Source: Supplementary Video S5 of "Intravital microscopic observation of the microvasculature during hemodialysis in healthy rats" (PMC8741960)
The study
The authors build a miniature dialyzer, dialyze anaesthetised healthy male Wistar Kyoto rats, and film the microvessels of a surgically exposed hind-limb skeletal muscle (extensor digitorum longus, EDL) at the same time. The same fields are filmed at baseline, after 1 h of a sham bypass procedure, and after 1 h and 2 h of hemodialysis.

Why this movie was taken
From its number it should be the video that goes with Fig. 3C, the 1 h hemodialysis time point of one field. The muscle is trans-illuminated, with a 450 nm filter before the camera to enhance red blood cells; no fluorescent marker is described. The video is shown with inverted grey levels, so blood, which absorbs this light, should appear bright. Single panel; field about 233 × 373 µm. Original recordings were 60 s at 30 frames per second; how this 441-frame file maps onto that is not stated. No clock or scale bar is visible in the frames shown.

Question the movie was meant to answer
At this time point, which vessels in the field carry moving red blood cells, and how does the blood move in them?

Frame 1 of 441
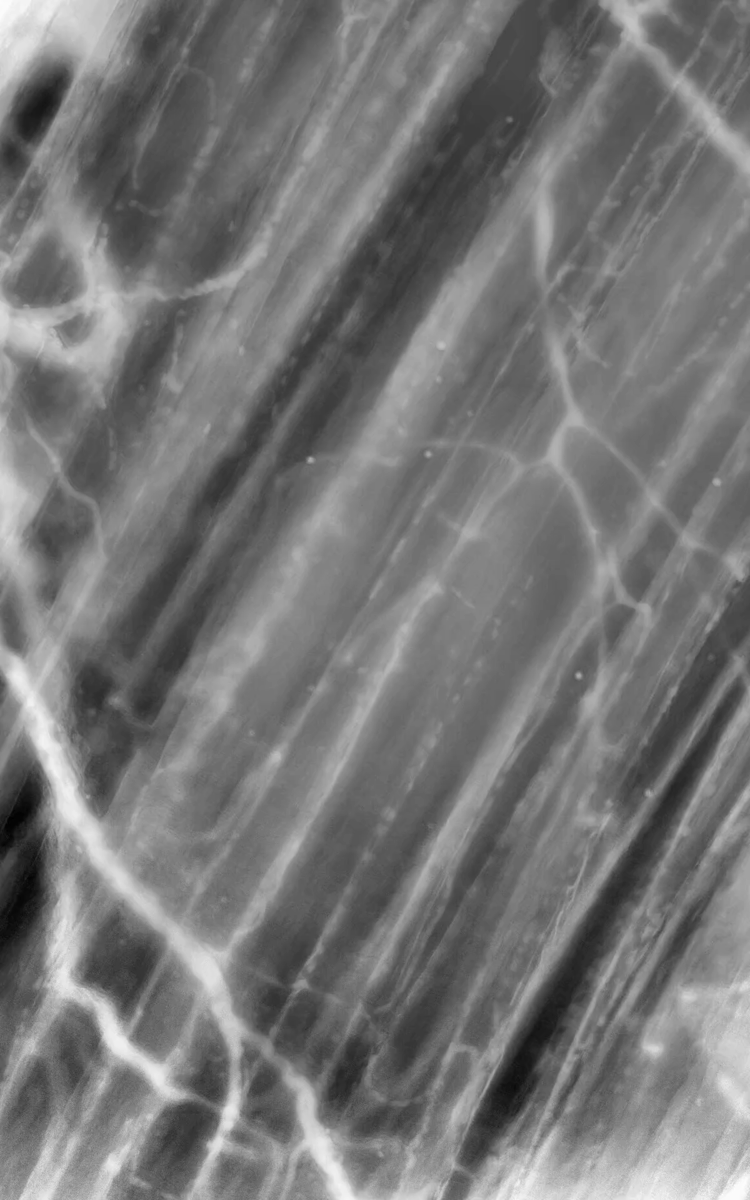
This is the microcirculation of a living rat EDL muscle, filmed probably 1 h into hemodialysis. Long parallel muscle fibres run diagonally, with capillaries lying in the grooves between them. Normally, arterioles feed these capillaries, red cells squeeze through in single file and release oxygen to the fibres, and venules collect the blood. Arteriolar tone and driving pressure set how many capillaries receive red cells at any moment. Dialysis could disturb this by changing blood pressure, blood volume or vascular tone, or through blood contact with the circuit, so the test is which vessels still carry moving cells.

Hemoglobin absorption supplies the contrast here. The thickest vessels, roughly 10 µm wide and crossing the fibres, hold a nearly continuous red-cell column; one forks near the lower edge and joins a straight vessel running along the fibres. A finer branching network crosses the fibres on the opposite side. Several capillaries between fibres appear as beaded rows, consistent with separate red cells spaced by plasma.

So blood fills vessels of several orders, but one frame cannot separate flowing from stalled cells. Arterioles and venules also stay unassigned until flow direction shows whether branches diverge or converge. Faint or empty-looking capillaries may carry only plasma or lie out of focus.

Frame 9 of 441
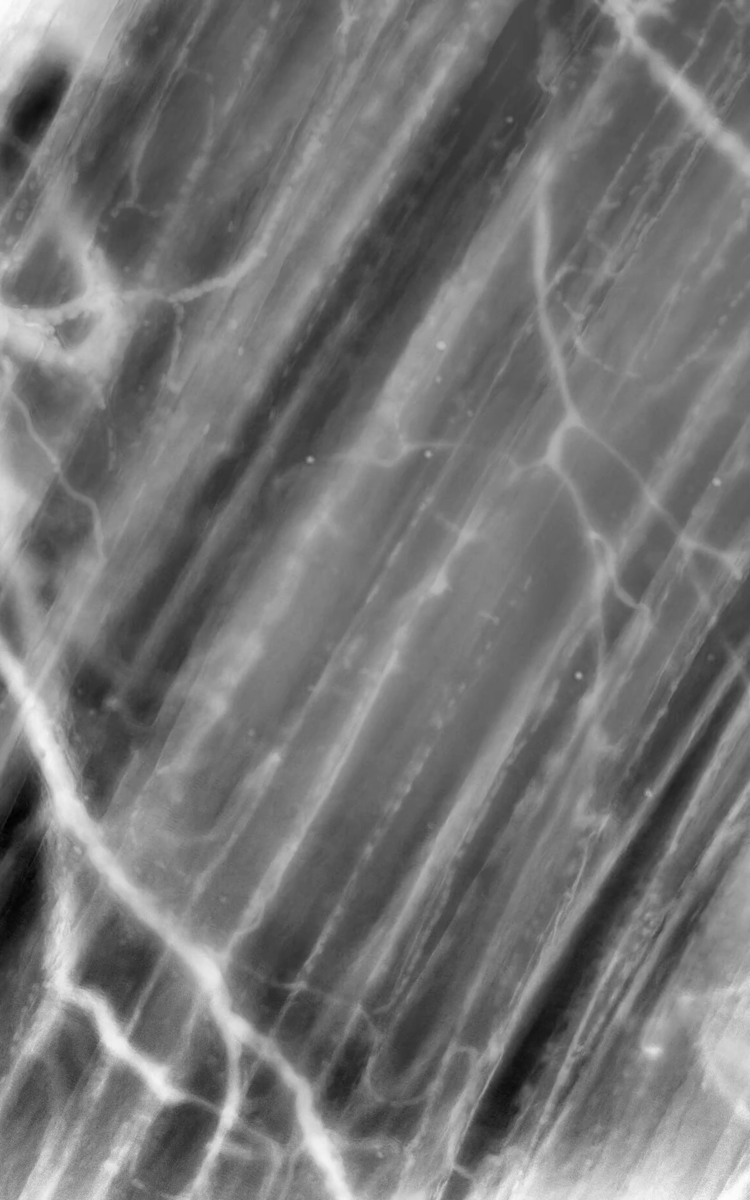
Red cells are moving through much of this capillary bed. In several grooves between fibres the bead patterns differ from frame to frame while the fibres stay put, so these cells are in transit, not lodged.

The fine network crossing the fibres is a terminal arteriole and its branches. A plasma-rich gap runs down its trunk, passes the fork and enters the side branch, where cells that had reached back almost to the fork are now found farther out and in a small twig. Cells cover roughly 7–9 µm per frame, always away from the trunk. Patchy filling fits the uneven splitting of red cells and plasma known at microvascular bifurcations.

The large vessel with the lower fork carries red cells the opposite way through its tree: streaks in the dense column run from both limbs into the joined stem, at about 5 µm per frame in its middle. Converging flow makes it a venule. A short side branch near the vessel cluster also fills with cells. No change in vascular tone is evident.

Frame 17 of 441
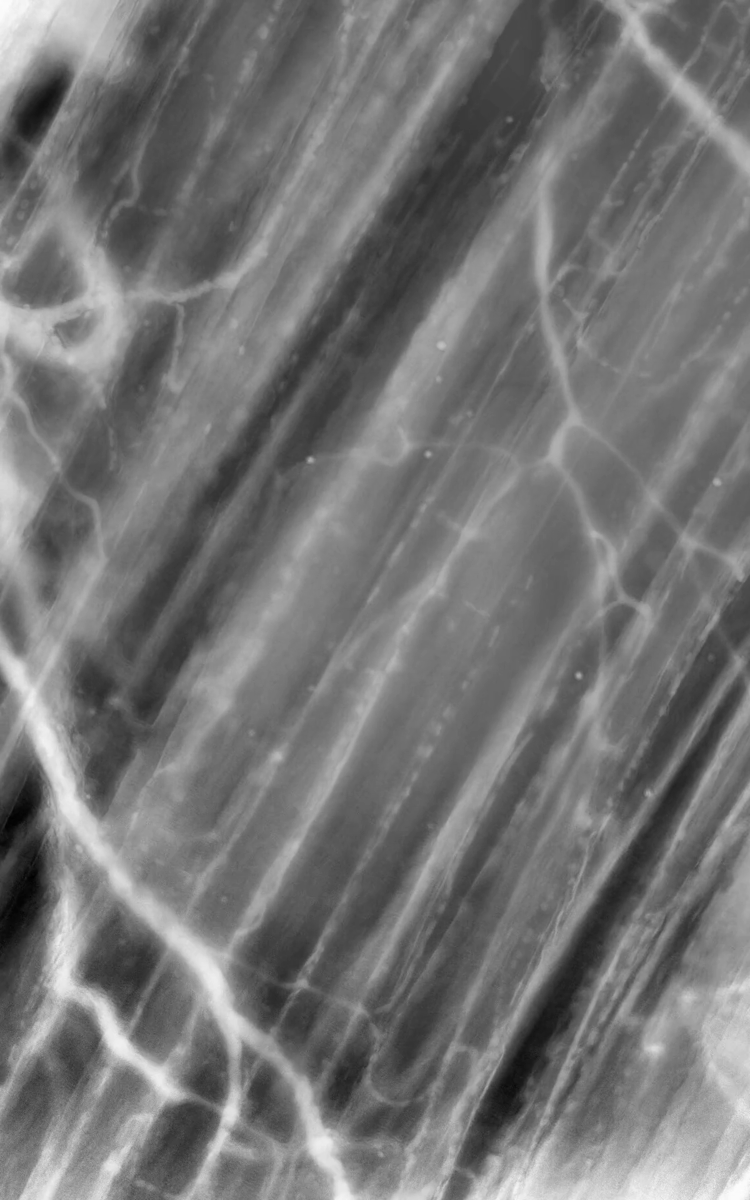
The terminal arteriole goes on sending red cells into its side branch, with plasma gaps between them. The gap seen just beyond the fork closes as a new train occupies the branch. By the end of the interval, cells form a faint but nearly continuous line from the fork out across several fibres. This refilling from the fork outward again shows divergent, arteriolar flow. A small loop on the lower branch has also filled.

A connecting twig leads cells from the side branch to a node in a groove between fibres, and the groove capillaries beyond it creep toward the venule. So one whole exchange route lies in view: arteriole, connecting twig, capillary, venule. The capillary leg is by far the slowest part. Cells pass through the arteriolar branches at roughly 7–8 µm per frame but advance only about 0.3 µm per frame in the groove capillary that ends at the venule, which leaves them longer beside the fibres for oxygen to unload.

Neither arteriole nor venule visibly changes calibre, so the patchy filling probably reflects uneven red-cell delivery at forks, not constriction.

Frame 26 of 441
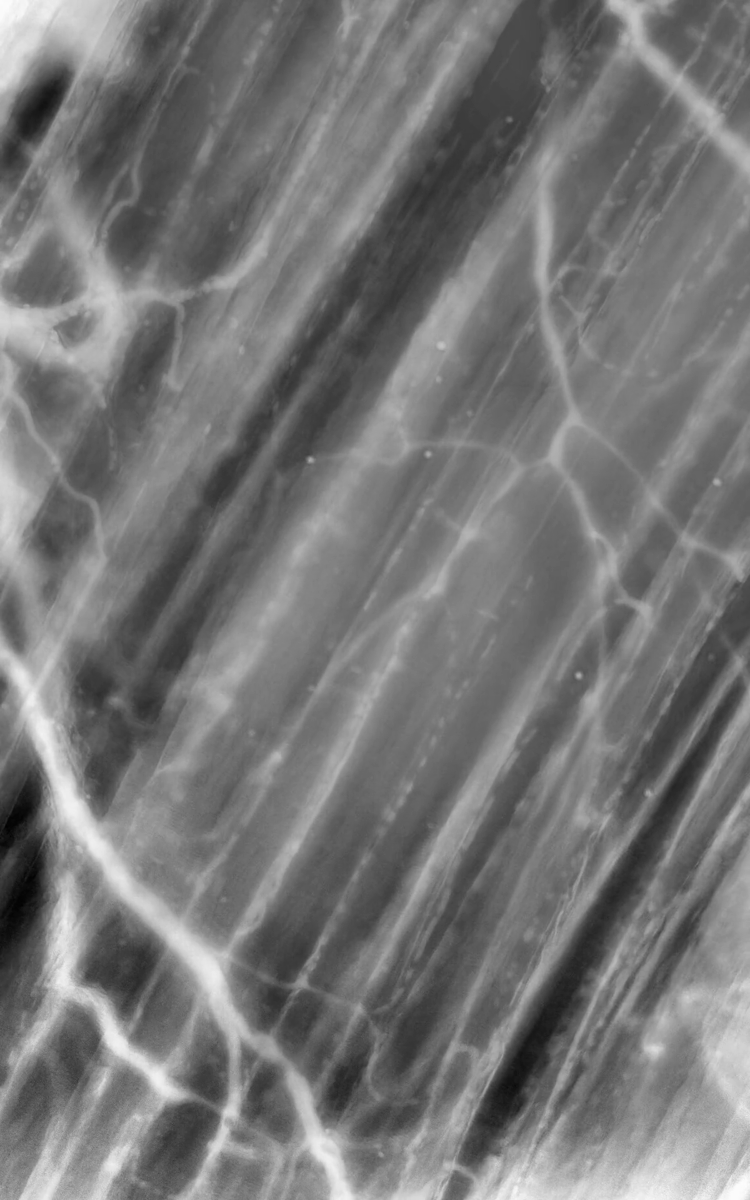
The bed is in sustained but uneven perfusion, with red cells still being delivered and the supply pattern unchanged. The arteriole's side branch keeps a faint, nearly continuous red-cell line across several fibres, so the train that filled it has not been followed by another wide plasma gap. Small vessels differ more: the loop on the arteriole's lower branch looks less complete, while a winding capillary above the vessel cluster shows more continuously. Such local, opposite changes are probably fluctuating red-cell supply at forks, as a general fall in pressure should thin most capillaries together.

Beside the venule, a groove capillary and a thin cross-connection both meet its wall at nearly the same place. Cells in the cross-connection travel toward that wall, at roughly 2 µm per frame in its last stretch, so it is a collecting channel that gathers capillary outflow and empties it into the venule. The venule's column stays dense and moving and its calibre steady, with no sign of stasis or constriction over this short interval.

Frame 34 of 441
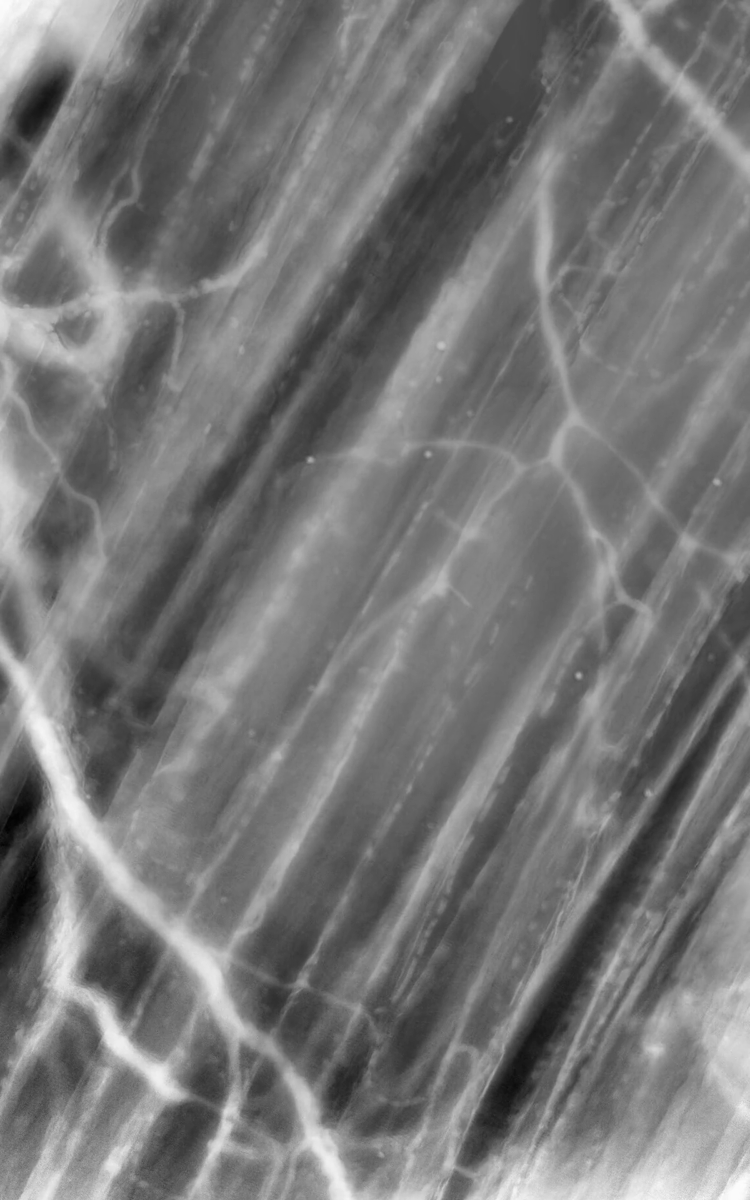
The muscle keeps its main routes perfused while red cells come and go in the smallest connections. The arteriole's side branch still carries a nearly continuous line of cells from the fork across several fibres, although a small twig farther along it fades. On the lower branch, the loop that had looked incomplete shows both limbs again, so its earlier gap was probably passing plasma rather than a closed vessel. Delivery is still fast, about 7 µm per frame in the opposite branch, and only eases a little toward the end.

A short spur also appears where the side branch's connecting twig meets a groove capillary, probably because red cells have entered a cross-connection there. Near the venule, the thin cross-connection keeps draining toward the venular wall, but the winding capillary that feeds its far end largely fades. These opposite changes again favour uneven red-cell distribution at junctions; a few cells entering or leaving can reveal or hide such a narrow vessel.

Changing rows of separate, elongated cells in the grooves show continued single-file transit. Neither arteriole nor venule visibly changes calibre, and venular flow continues from both limbs into the stem.

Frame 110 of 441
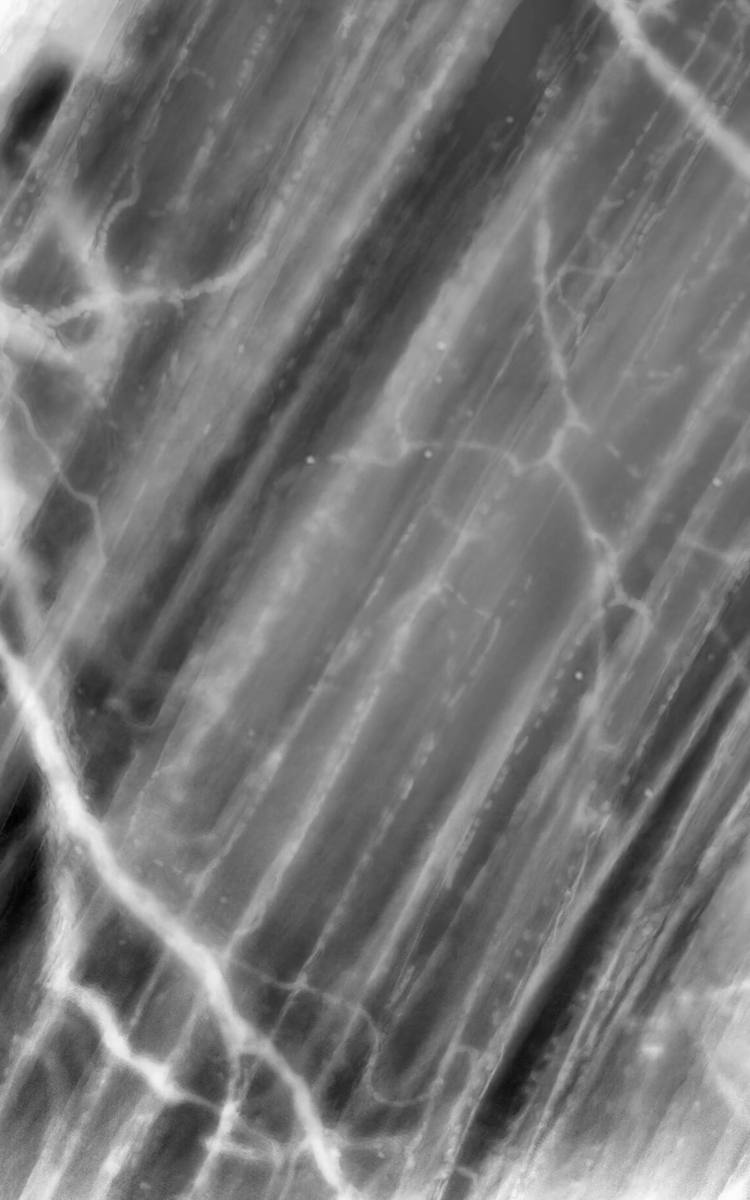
Flow through the terminal arteriole falls almost to a standstill by the end of this interval. Its cells slow from about 7 to 3 µm per frame near frame 50, partly recover to 6 by about frame 75, then drop below 1. In the lower branch they even drift slightly back toward the fork. The narrow, beaded trunk and the few separate cells in the opposite branch are red cells now slow enough to be seen singly, with plasma between them; fewer cells may also be entering.

The capillaries this arteriole supplies nearly stop with it, as do vessels beside the cluster and in the far corner of the field. So wide a pause points to a loss of driving pressure or a constriction upstream, out of view. In hamster muscle, arteriolar vasomotion can close a feeding arteriole briefly [PMC6345695]; dialysis need not be the cause.

The venule keeps flowing at 3–4 µm per frame, probably because it also drains territory outside the field. Along its walls, pale oval bodies about 5 µm long move downstream at only about 0.2 µm per frame, far slower than the blood: these are probably rolling leukocytes.

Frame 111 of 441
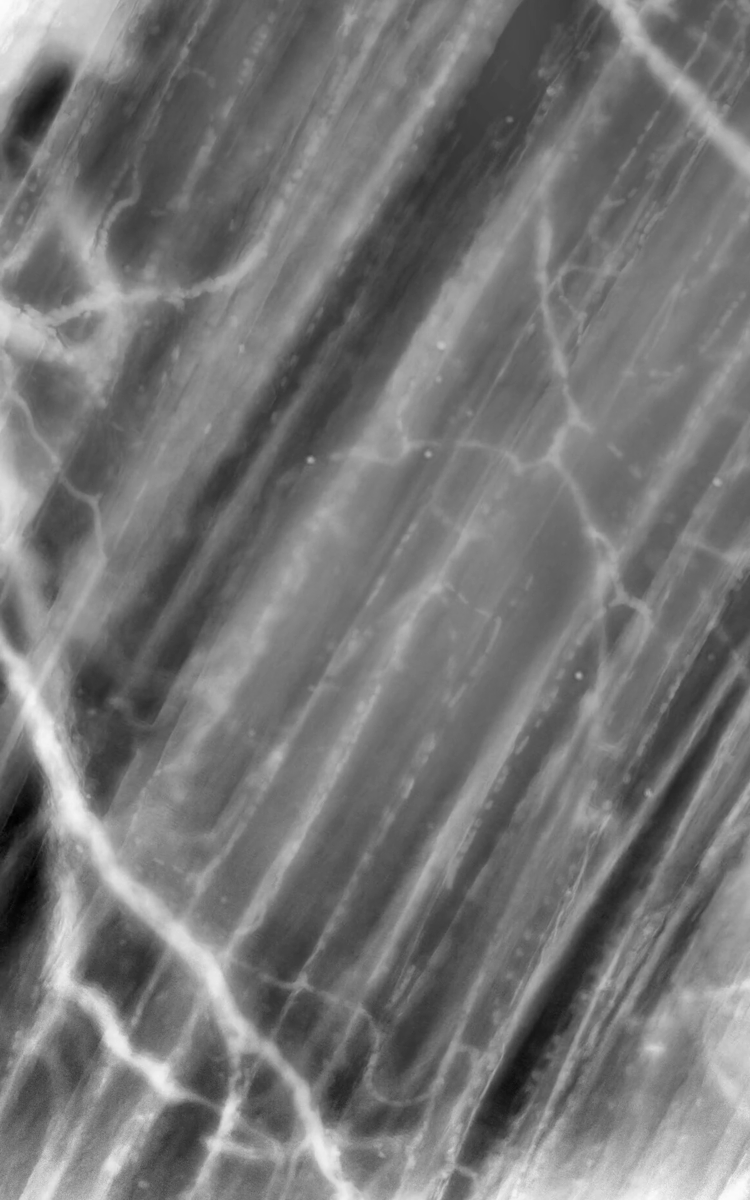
The arteriole's territory stays near standstill over this single-frame step. The terminal arteriole still shows a narrow, beaded column, and its side branch stays filled from the fork across the fibres, but the same cells sit in almost the same places: bead patterns in the trunk, the opposite branch and the groove capillaries are preserved, with shifts well under 1 µm. When this arteriole was flowing freely its cells covered about 8 µm in one frame, so the stillness is real and not just a result of the short step. Cells that stay put keep giving up oxygen to the same stretch of fibre until flow returns.

The arrest is regional, not complete. The cross-connection still creeps toward the venule, and the venule itself keeps its dense column without visible calibre change. Nothing here shows whether the arteriole's own wall has narrowed.

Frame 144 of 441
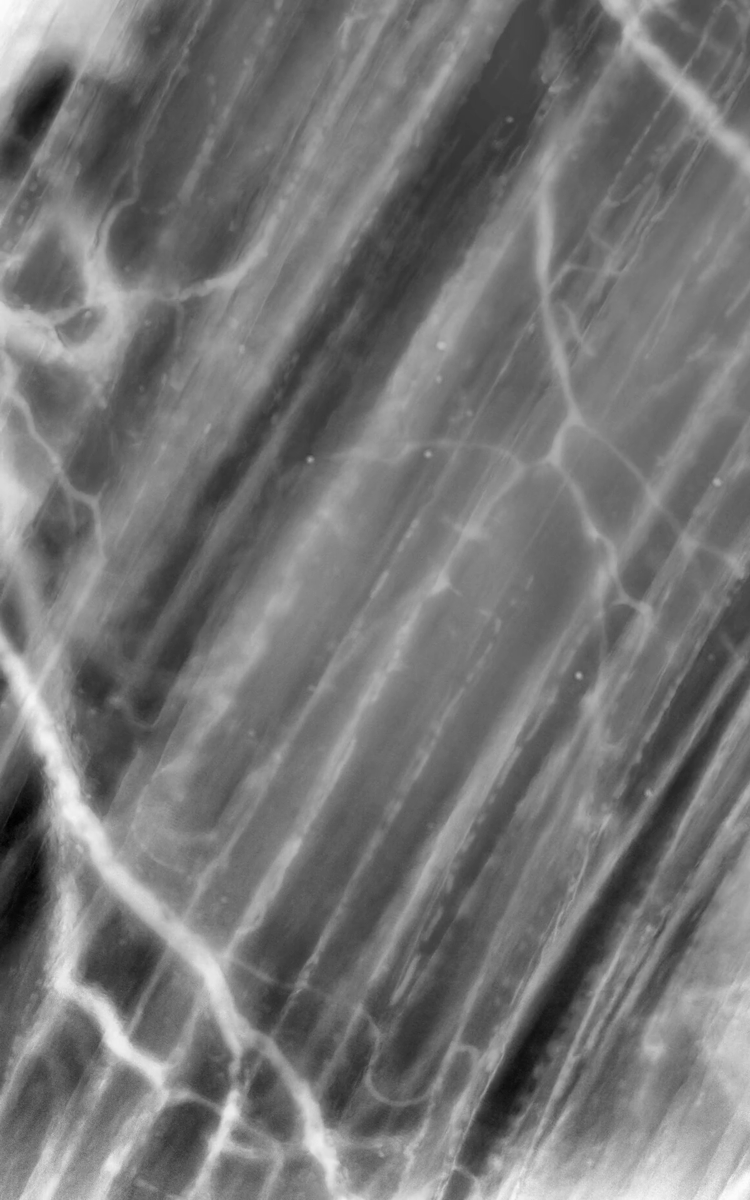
Flow returns to the terminal arteriole, so the arrest was a reversible pause. Cells barely move until about frame 116, then speed up within some 20 frames, from about 0.5 to 10 µm per frame in the opposite branch. The beaded trunk turns smooth mainly because fast cells blur within each exposure. The opposite branch refills into a fine continuous line for the same reason plus a denser supply, and the side branch grows fainter and smoother as its cells also speed up. The backward drift in the lower branch ends.

All branches restart together, and the groove capillaries follow, so the resistance or pressure that changed lies upstream of the fork. Relaxation of a constricted feeding arteriole would do this; a rise in perfusion pressure would too, and the movie cannot separate them.

The beaded vessel beside the cluster is a tributary: its cells stand still for most of the interval, then move toward the cluster. A thin link at the end of the venule's lower limb briefly loses its cells, then regains them. The venule stays densely filled and flowing throughout.

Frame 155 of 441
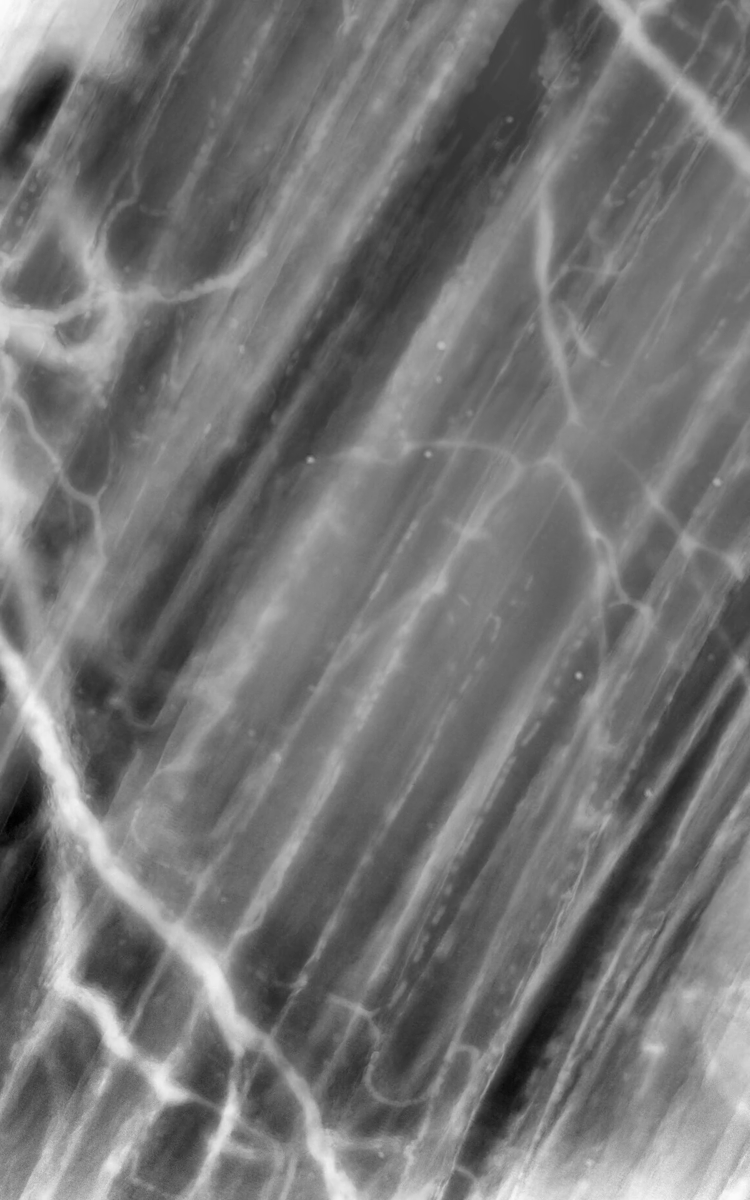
The terminal arteriole now flows fast but unevenly, and a plasma-rich gap makes its direction plain. The column first thins at its upstream end; the thinning then reaches the segment just above the fork, and finally the fork itself, while a dense column re-forms behind. The gap covers the visible trunk in about six frames, some 11–13 µm per frame. At the end the fork and the start of the opposite branch look nearly empty, yet the side and lower branches still hold cells that entered earlier. This shows flow toward the fork and into its branches. A moving gap points to uneven supply from upstream more than to local constriction, though vasomotion out of view could cause it.

A plasma gap also passes along the thin cross-connection beside the venule. The cells nearest the wall have emptied into the venule, leaving that stretch clear, and the next train advances toward it from the junction with the groove and winding capillaries, at about 1.5 µm per frame. That is drainage into the venule, whose own column stays dense.

